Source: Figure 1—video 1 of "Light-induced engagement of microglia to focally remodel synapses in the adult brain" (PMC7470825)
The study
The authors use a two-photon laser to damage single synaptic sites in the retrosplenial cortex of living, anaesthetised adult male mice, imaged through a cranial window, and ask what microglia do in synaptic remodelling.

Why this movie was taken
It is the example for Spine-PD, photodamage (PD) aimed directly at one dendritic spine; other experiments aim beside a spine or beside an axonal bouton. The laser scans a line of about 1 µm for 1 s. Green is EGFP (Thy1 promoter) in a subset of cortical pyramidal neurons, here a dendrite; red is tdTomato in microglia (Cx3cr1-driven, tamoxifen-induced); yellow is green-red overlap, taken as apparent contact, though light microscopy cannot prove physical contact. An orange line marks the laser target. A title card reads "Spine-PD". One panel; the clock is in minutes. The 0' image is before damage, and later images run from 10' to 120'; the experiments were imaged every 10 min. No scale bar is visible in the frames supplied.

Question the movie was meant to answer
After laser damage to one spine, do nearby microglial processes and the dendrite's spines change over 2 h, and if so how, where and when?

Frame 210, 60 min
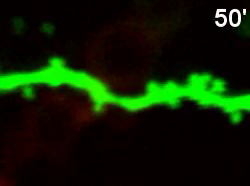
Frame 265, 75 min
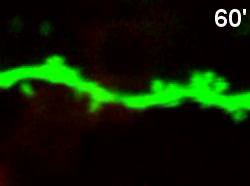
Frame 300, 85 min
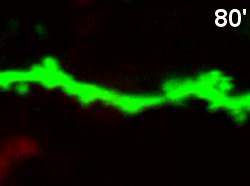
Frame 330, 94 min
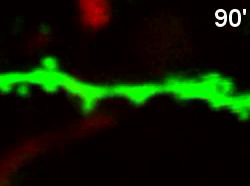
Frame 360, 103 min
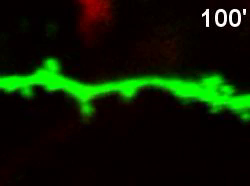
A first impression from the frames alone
The injured shaft first bows away from the laser side, then overshoots baseline and arches toward it. Seen: the stretch just beyond the opposite spine sags away from the target side at 50'-80', is nearly flat at 90', and at 100'-120' rises above its 0' line. By eye the total excursion is roughly 1.4 µm and the overshoot about 0.5 µm, taking the laser line as 1 µm. The trough of the bend also moves toward the opposite spine, while the ends of the branch stay roughly in place. Simple recovery from pushing would stop near the baseline. Inference: a swollen volume on the target side may have pushed the shaft out and then collapsed, leaving a slackened shaft to buckle or be pulled into the vacated space. Changing tissue tilt is the main alternative. The notes describe the bend and the late arch but do not treat them as one reversal past baseline.

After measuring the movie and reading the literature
Injured dendrite bows away, then bends back
In one movie, a dendrite bowed about 1.2 µm away from a laser-damaged spine and then, between 80 and 100 minutes, swung back into an arch the other way, although against a nearby landmark it only returned close to its starting position.

The test that would settle this, a 3D centre line against unlesioned neighbours, cannot be run on flat movies, and one check came out against the claim: measured from the nearest landmark, the shaft does not overshoot.

A dendrite in adult cortex usually keeps its course for hours. Here one spine was cut with a laser. Tracing the shaft through the movie's 13 distinct images, I found that it bowed away from the damage by 0.8 µm at 30' and 1.0–1.3 µm at 50–80', was half recovered at 90', level at 100', and arched the other way by 0.2–0.4 µm at 110–120'. Both edges of the shaft reversed, although the near edge ended close to baseline. The sign of the bend flipped between 90' and 100'. Scaling and shearing the starting line does not reproduce the shapes. From 50' to 120' the nearest landmark held within 2.5 px while the shaft moved about 20 px. So the reversal is real in the image.

The first reader's account needs narrowing. Relative to that landmark the shaft came back to within 0.3–0.4 µm of its start, still on the far side. The left end of the branch also moved, and the trough jumped to a kink at the opposite spine instead of gliding. What remains is a changed shape, not a changed position.

The reversal appears in none of the five other movies measured. A small lasting shift away is clear in a depleted Spine-PD movie (4–5 px, with two of three landmarks within 2 px) and likely in a Near-Spine-PD movie, where landmarks drift as much; in the depleted Near-Spine-PD movie it is within noise. One depleted dendrite cannot say whether the large bow needs microglia.

The cause is untested. A faint red ring sits above the sag at 40–60' and is gone by 70–80', which fits a swollen volume. But the sag is deepest after the ring has gone, and red signal does not follow bow size. Tilt of a branch curved in depth is still open, since landmarks dim and stacks were aligned on the dendrite.

The paper prints the 30' sag and 120' arch in Fig. 1C1 without comment; Figs 2 and 3 and the supplements seen plot no shaft position. The nearest paper opened reports spines stretched during microglial contact. What is left as new is one dendrite's time course: a lead, not a finding.

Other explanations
1. Tilt or focus change of a branch curved in depth, seen in a flat view (about 28%). FOR: blobs fade from 104 to 12–40 grey levels; the left end moves 20 px; stacks had 5–10 slices at 1 µm and were aligned on the dendrite. AGAINST: blob 1 moves about 2.5 px in y during the reversal; scale plus shear of the 0' line fits badly, though that test does not cover depth curvature. Not excludable without z-stacks.
2. Microglial process pushing, then pulling or releasing (about 14%). FOR: red contact at 10–40'; a new process reaches the opposite spine at 90' as that site becomes the trough; the reversal was absent in both depleted movies, but also in the three other movies with microglia. AGAINST: red does not follow bow size.
3. Remodelling or local shortening inside the dendrite (about 8%). FOR: bump-to-opposite-spine distance falls 51 to 28 px over 90–120'; shaft thinned. AGAINST: the paper marks that bump as a gained spine at 120', so it may not be one fixed point.
4. Loss of the target spine shifting the traced midline: rejected as the main cause, the edge opposite the target moves too.
5. In-plane drift, duplicates or saturation: under 5%.

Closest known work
Nearest opened: PMC5964317 (passages): microglial contact stretches spines (2 of 31) and induces head filopodia in slice cultures. Same: a physical change of dendritic structures near microglia. Differs: spines not shaft, slices, no laser injury.
PMC7470825 (source, opened): prints the bend at 30' and 120' unremarked.
PMC6060065 (passages): two-photon ablation in cortex gives beaded dendrites; larger injury, no bend or return in the passages.
Abstracts only: PMC5007295 (contact-induced filopodia), PMC4703956 (laser dendrotomy).
Left as new: only the time course and sign reversal of shaft bending in this one dendrite. Searches found no direct match, but cover only titles and abstracts of open papers.

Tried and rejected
- In-plane drift as the cause of the reversal: rejected.
- Absolute overshoot: not supported against the landmark.
- Visible microglial mass as the pushing body throughout: not supported, no correlation.
- Smoothly travelling trough: the data look like a switch at 90'.
- My earlier statement that the away shift was seen in 3 of 5 other movies: narrowed after landmark and edge tests.
- Video 4 numbers: change sign with the chord chosen (about -2 px in a check, +2 to +11 px), so dropped.
- Traces that left the shaft (thresholds 150–200; first video 5 trace) and clipped blob windows: replaced. One landmark script failed and was rerun by another method.

